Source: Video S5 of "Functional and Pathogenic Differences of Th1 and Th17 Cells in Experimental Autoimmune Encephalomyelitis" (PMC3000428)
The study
The authors grow CD4+ T cells from 2D2 transgenic mice, whose T cell receptor recognises the myelin protein MOG, polarise them into Th1 or Th17 cells, transfer them into mice, and also co-culture them with cells that can present antigen.

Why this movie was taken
It is part of a set testing individual molecules in Th1-astrocyte co-cultures. Primary mouse astrocytes expressing GFP (green) were irradiated, pre-treated with IFN-γ and TNF-α to raise MHC class II, and given MOG 35-55 peptide; the T cells are not described as labelled. The area covered by green, intact cells is the authors' readout in related assays. Three panels, left to right: astrocytes only; with Th1 cells; with Th1 cells plus an antibody blocking IFN-γ. Fluorescent time-lapse of a 48 h culture; the caption says every 30 min, but the printed clock runs from 5 to 42 h over 38 frames, so about 1 h per frame. No scale bar.

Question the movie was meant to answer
What happens to astrocytes over time with or without Th1 cells, and does blocking IFN-γ make any difference?

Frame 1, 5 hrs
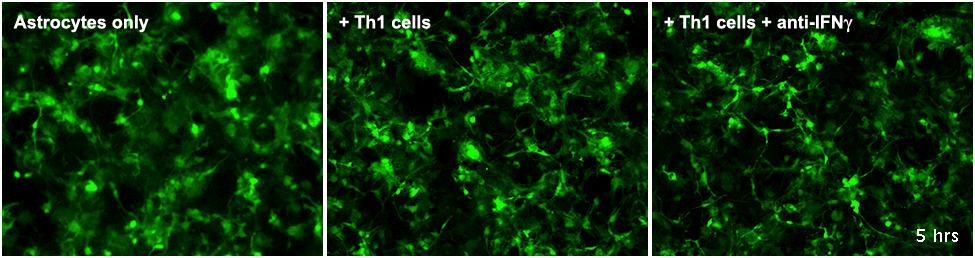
Astrocytes here stand in as the antigen-presenting cells that a myelin-specific T cell could meet in the inflamed brain. Resting astrocytes carry little MHC class II, but IFN-γ, helped by TNF-α, induces it, so these pre-treated cells should display MOG 35-55 to the 2D2 receptor. Recognition normally makes Th1 cells release IFN-γ and other cytokines and can engage contact-dependent signals. The antibody therefore asks whether IFN-γ made during co-culture drives what the astrocytes do next; it cannot undo the earlier priming. Irradiation limits division, so lost cells should not be readily replaced. GFP fills living astrocytes and reports their shape and integrity, while the unlabelled Th1 cells must be inferred from their effects.

At 5 h, astrocytes still form an extensive network in all three cultures. Broad, dim cell bodies overlap in the astrocyte-only culture, whereas both Th1 cultures show more slender processes and dark gaps, some ringed by thin astrocyte arms. That could be an early T cell effect, but uneven plating or focus could equally explain it, and there is no earlier frame to compare. The few compact, bright, round cells, present even without T cells, may be rounded or dying astrocytes. Widespread astrocyte loss is not evident yet.

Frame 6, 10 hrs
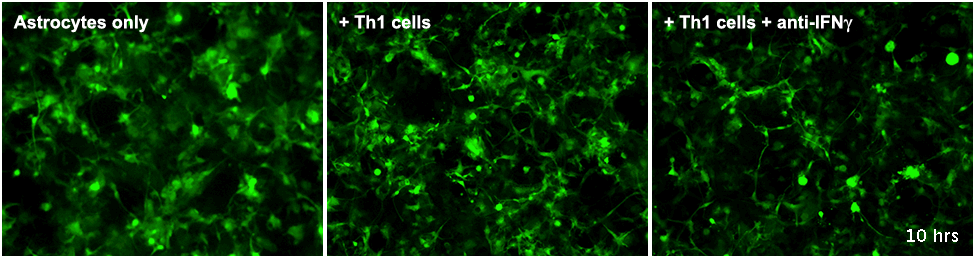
Astrocytes in both Th1 cultures are starting to round up one at a time, while those cultured alone keep nearly the same spread network. The clearest case is under IFN-γ blockade: a broad, bright astrocyte still spread at 6 h has pulled into a compact body by 7 h, and is a smooth sphere from 8 to 10 h. A second astrocyte there collapses over the same hours, and bright round cells, some with small fragments beside them, also dot the culture with Th1 cells alone.

Collapse within about an hour suggests adhesions letting go as actomyosin contracts, probably early in cell death. The retained GFP means the membrane has not yet ruptured, which fits apoptosis better than immediate lysis, though no death marker is shown. Mitotic rounding is less likely after irradiation and over several hours without division.

The two Th1 cultures already differ. Under blockade the dim spread layer draws back, and the astrocyte-covered area falls by about a quarter between 5 and 10 h; with Th1 cells alone it hardly changes. Blocking IFN-γ has therefore not prevented early damage, hinting at another T cell signal, perhaps contact-dependent or another cytokine. Thinner processes can drop below visibility without dying, so this is not yet a count of lost cells.

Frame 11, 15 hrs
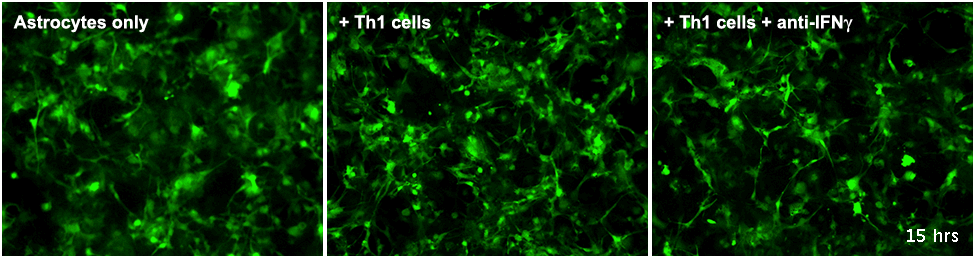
Astrocytes under IFN-γ blockade are now going from rounding to loss, while their surviving neighbours spread back out. The sphere that formed by 8 h shifts by more than its own diameter between 10 and 11 h, so it is barely anchored, and is gone by 12 h. It either detached and floated away or ruptured and spilled its GFP; hourly frames cannot tell which. The second sphere instead dims over several hours, as a slow leak, re-flattening or drift out of focus would make it. Nearby, a ragged, lobed bright mass draws in its fringe and becomes compact, with small fragments around it, as expected if dying cells bleb and condense. It still holds GFP at 15 h, so collapse takes about an hour but clearance can take much longer.

The early thinning under blockade largely reverses: the astrocyte-covered area returns from about three quarters of its starting value at 10 h to nearly all of it at 15 h. The gain is patchy and comes with broader cell bodies and longer processes, so survivors are probably re-spreading into space left by neighbours, though a focus change could add to it. With Th1 cells alone the covered area still holds near its starting value, and processes now cross part of an earlier gap. So far, then, remodelling keeps up with loss. Astrocytes cultured alone barely change, which argues against irradiation or imaging as the main cause.

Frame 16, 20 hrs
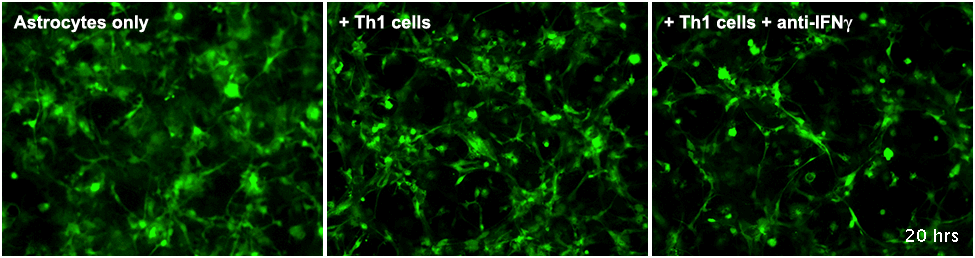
Astrocyte loss now outpaces remodelling, abruptly under IFN-γ blockade and more slowly with Th1 cells alone. Under blockade the recovered dim layer between cords gives way, and the covered area falls from about 95% of its starting value at 16 h to about 60% at 20 h, leaving wide cell-free gaps. A broad, fan-like astrocyte or cluster beside one gap narrows into a bright, taut bundle, most visibly between 17 and 18 h. As neighbours let go, contractile tension probably pulls the remaining cells together along their surviving attachments. With Th1 cells alone the area is still about 84% at 20 h, but gaps are opening, and one astrocyte collapses into a large bright sphere between 18 and 19 h, with a thin process left beside it. Astrocytes cultured alone still barely change.

Dying cells clear unevenly: the lobed mass is smaller and smoother but still holds GFP at 20 h. Nearby, a GFP ring with a dark centre appears at 18 h and persists, perhaps a vacuolated astrocyte or one wrapped around an unlabelled cell.

Blockade is not sparing the network, so IFN-γ made in co-culture looks dispensable, if neutralisation is effective. In companion movies from the same study, Th1 supernatant left astrocytes spread, which favours a signal needing the T cells themselves, and an antibody to Fas ligand did not stop gaps opening. The blocked culture began sparser, so its earlier fall need not mean that blockade worsens damage.

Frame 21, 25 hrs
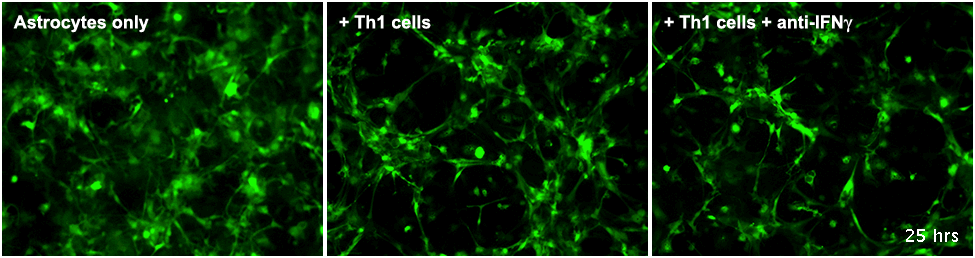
Astrocyte networks in both Th1 cultures are turning into tension-bearing cords around rounded gaps. With Th1 cells alone, a fan-shaped astrocyte with fibre-like streaks narrows and shortens, then between 23 and 24 h becomes a bright sphere. Matching the earlier collapse under blockade, this suggests adhesion failure and contraction, again with GFP retained. The sphere that appeared by 19 h shows what can follow: it drifts across its gap, stays fully bright to 24 h and is gone or only a faint remnant by 25 h. Beside another gap, the faint remaining layer clears while a surviving astrocyte stretches into a spindle bridging its edge.

Under IFN-γ blockade, the bright cord shortens toward its cluster, apparently after losing its far attachment. The lobed mass followed since about 10 h becomes a smooth sphere at 21 h, dims at 22 h and is gone by 23 h, through GFP leakage, detachment or drift out of focus. It had held its GFP for about twelve hours after condensing, so visible GFP can long outlast collapse. The GFP ring becomes more angular, favouring a changing, possibly living cell over inert debris.

The astrocyte-covered area keeps falling with Th1 cells alone, to about three quarters of its starting value, while the blocked culture pauses near 60% after its steep loss. Astrocytes alone stay spread, so blockade shows no clear protection.

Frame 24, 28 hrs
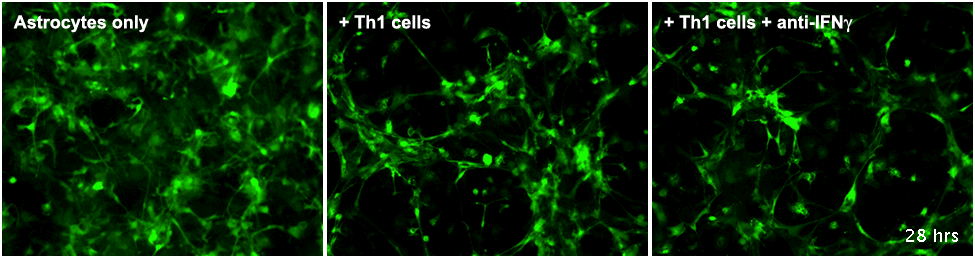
The astrocyte network with Th1 cells alone appears to recoil as a unit, as expected of a contractile sheet losing some of its anchors. Two linked clusters beside the upper gap move together toward the middle of the network. Most of the shift happens between 25 and 26 h, then it slows and nearly settles by 28 h. That fast-then-slow course suggests stored tension released when attachments failed, rather than crawling. By 28 h, fine parallel strands fan from one cluster to its neighbours, so surviving cells are probably carrying the load again.

The sphere that formed by 24 h stays bright and nearly in place, showing that rounding need not lead to prompt membrane rupture. Under IFN-γ blockade, the central bright cluster becomes more compact, and two compact bodies at its side of the culture fade or disappear by 28 h. The spindle-shaped astrocyte bordering the large gap remains stretched. Astrocytes alone show no comparable recoil, and blockade still gives no obvious rescue.

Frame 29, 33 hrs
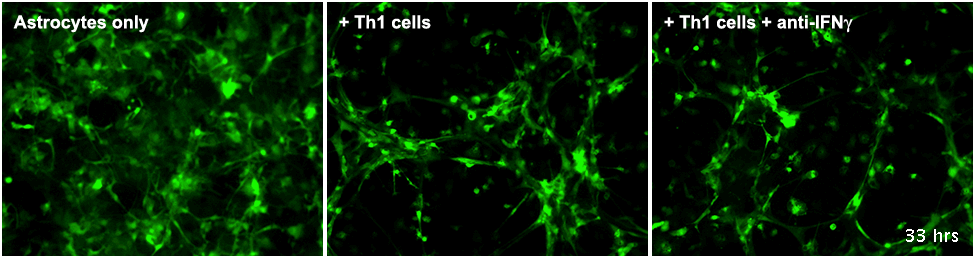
A rounded astrocyte with Th1 cells alone now reaches the end of its course. The sphere that formed by 24 h stays fully bright through 30 h and is gone by 31 h, with no gradual fading. GFP was therefore held for about six hours and then lost within one, either by membrane rupture, as in secondary necrosis after apoptosis, or by the cell floating away.

Surviving astrocytes nearby keep consolidating. Between 28 and 31 h, faint material clears from a small gap, and its border smooths into a rounded arch of cord, probably because contractile tension pulls the attached cells taut. A branched astrocyte beside it folds into a hooked arm hanging from that cord. Remodelling then slows.

A GFP ring with a dark centre becomes distinct by 31 to 32 h beside the fan-shaped cluster, so this form is not peculiar to blockade. Under blockade, the cords largely hold but cell-free gaps remain, and astrocytes alone stay spread. Blocking IFN-γ still shows no clear rescue.

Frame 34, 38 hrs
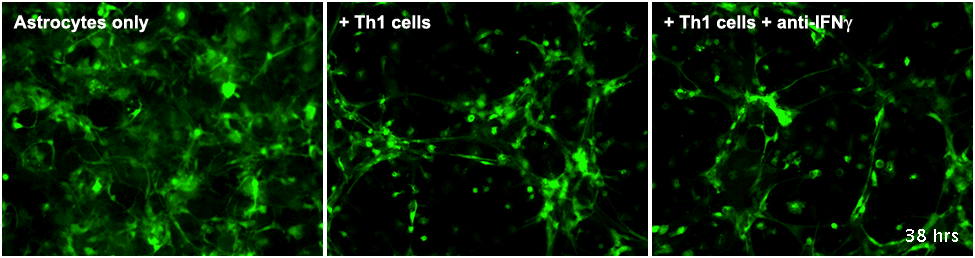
Astrocytes with Th1 cells alone now pull their cord framework apart toward its two ends. One cluster withdraws steadily from 33 to 38 h, by roughly one and a half rounded-cell diameters, and tightens from a broad sheet into a compact knot with radiating strands. The opposite cluster stays put, so the cord joining them lengthens and thins rather than dragging both ends together. A long thin strand above it also fades over these hours. Steady contraction of well-anchored cells probably draws material out of the spans between them.

Loss continues one cell at a time. At the edge of the large lower gap, a slender astrocyte process stretched at 33 h is replaced by a compact body by 34 h, which still holds GFP at 38 h. A ragged astrocyte beside the withdrawing cluster condenses by 36 h. Both fit the earlier pattern of adhesion failure and contraction with the membrane initially intact. A bright sphere beside the GFP ring instead becomes irregular by 35 h and dims gradually, so it may be leaking GFP, flattening again or leaving focus. In the cord, a bulge separates from its bundle by 36 to 37 h, probably a surviving cell sliding or being pulled.

Under IFN-γ blockade, cords and gaps largely persist, while astrocytes alone remain mostly spread. Blockade therefore still shows no clear rescue.

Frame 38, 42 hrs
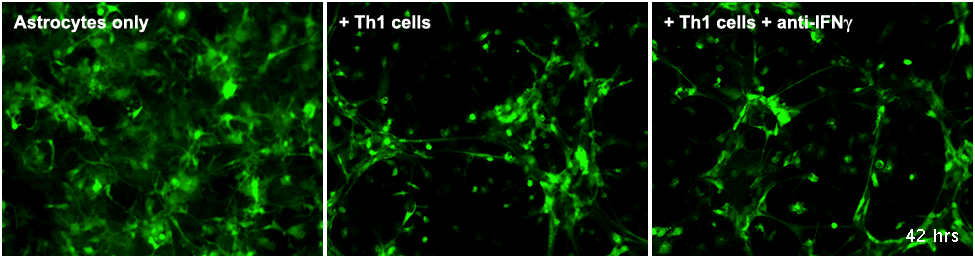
Surviving astrocytes with Th1 cells alone are still under tension, and another attachment now fails. The thin strand that had tethered the fan-shaped cluster across the upper gap is lost between 38 and 39 h. The cluster's trailing cells are drawn in most in that same hour and then more gently to 42 h, ending as a denser mass with a bright, scalloped margin. This looks like a smaller version of the earlier recoil: stored tension is released when an anchor gives way, followed by continued contraction. The GFP ring beside it stays behind, so it is probably not mechanically coupled. Its dark centre shrinks by 40 h and is filled by 41 h: a vacuole may have collapsed, an enclosed unlabelled cell may have left, or focus may have shifted.

Under IFN-γ blockade, the bright central cluster becomes more lobed and opens around a small gap, while most cords persist. Astrocytes alone remain broadly spread to the end.

Both Th1 cultures finish with about half of their starting astrocyte-covered area, against more than 90% without T cells. Blocking IFN-γ gives no obvious protection in these fields. Another T cell signal is likely, though antibody efficacy and antigen dependence are not tested here.

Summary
Astrocytes primed with IFN-γ and TNF-α and given MOG peptide should present it on MHC class II to 2D2 Th1 cells, whose response could then damage or remodel them. At 5 h, astrocytes form extensive networks in all three cultures, already somewhat sparser under IFN-γ blockade. From about 7 h, individual astrocytes in the Th1 cultures collapse into spheres within roughly an hour. They keep their GFP at first, so their membranes are probably intact, and some later vanish. Under blockade the astrocyte-covered area dips by a quarter by 10 h, recovers by 15 h as survivors probably re-spread, then falls steeply to about 60% of its start by 20 h. With Th1 cells alone it holds until about 17 h and then declines steadily. The remaining astrocytes form cords around cell-free gaps, probably under actomyosin tension. With Th1 cells alone, linked clusters recoil at 25–26 h, one cluster withdraws along a lengthening cord from 33 h, and a tether is lost at 38–39 h as another cluster gathers. Both Th1 cultures end with about half their starting area. Astrocytes cultured alone keep over 90%, so irradiation, priming and imaging do not by themselves explain the loss.

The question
Th1 cells are accompanied by progressive astrocyte rounding, loss and retraction into cords, while astrocytes alone remain a spread network; the 25, 33 and 42 h frames show this clearly. Blocking IFN-γ gives no obvious protection: relative to their own starts, both Th1 cultures end near half, and the steep fall comes earlier under blockade. The movie answers the first part clearly for these fields and the second only partly. The blocked culture started sparser, there is one field per condition, and partial protection could be missed. Neutralisation is not verified, and IFN-γ given beforehand had already acted. The result suggests that IFN-γ made during co-culture is dispensable. Companion movies from the same study narrow the cause: Th1 supernatant left astrocytes spread, and an MHC class II-blocking antibody delayed the loss, pointing to T cells acting in place and at least partly on recognition of antigen. Anti-Fas ligand, a granzyme B inhibitor or a caspase inhibitor did not keep the network spread in single fields, so the signal remains open.

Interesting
1. Surviving astrocytes behave as a tensioned network, recoiling at 25–26 h and gathering again when a tether is lost at 38–39 h. Contraction could detach cells and enlarge gaps beyond those directly attacked, so GFP area mixes retraction with death. I am fairly confident of the tension, less of its role in loss. Laser-cutting cords or inhibiting myosin II with blebbistatin, alongside death markers, would test it.

2. Rounded astrocytes can keep GFP for hours: two spheres with Th1 cells alone stayed bright at 19–24 h and 24–30 h before vanishing within an hour, and a condensed mass under blockade lasted about twelve hours. Apoptosis followed by secondary necrosis or detachment is plausible, with moderate confidence. GFP brightness would then lag behind death commitment. Caspase-3/7 and propidium iodide reporters, imaged every few minutes, would test this.

3. Small GFP rings with dark centres appear in both Th1 cultures, from 18 h under blockade. They could be vacuolated astrocytes, astrocytes enclosing T cells, or phagocytes around debris. The rings are clear, but their identity is very uncertain. Labelled T cells, confocal stacks, and GFAP, Iba1 and lysosomal staining would distinguish these.

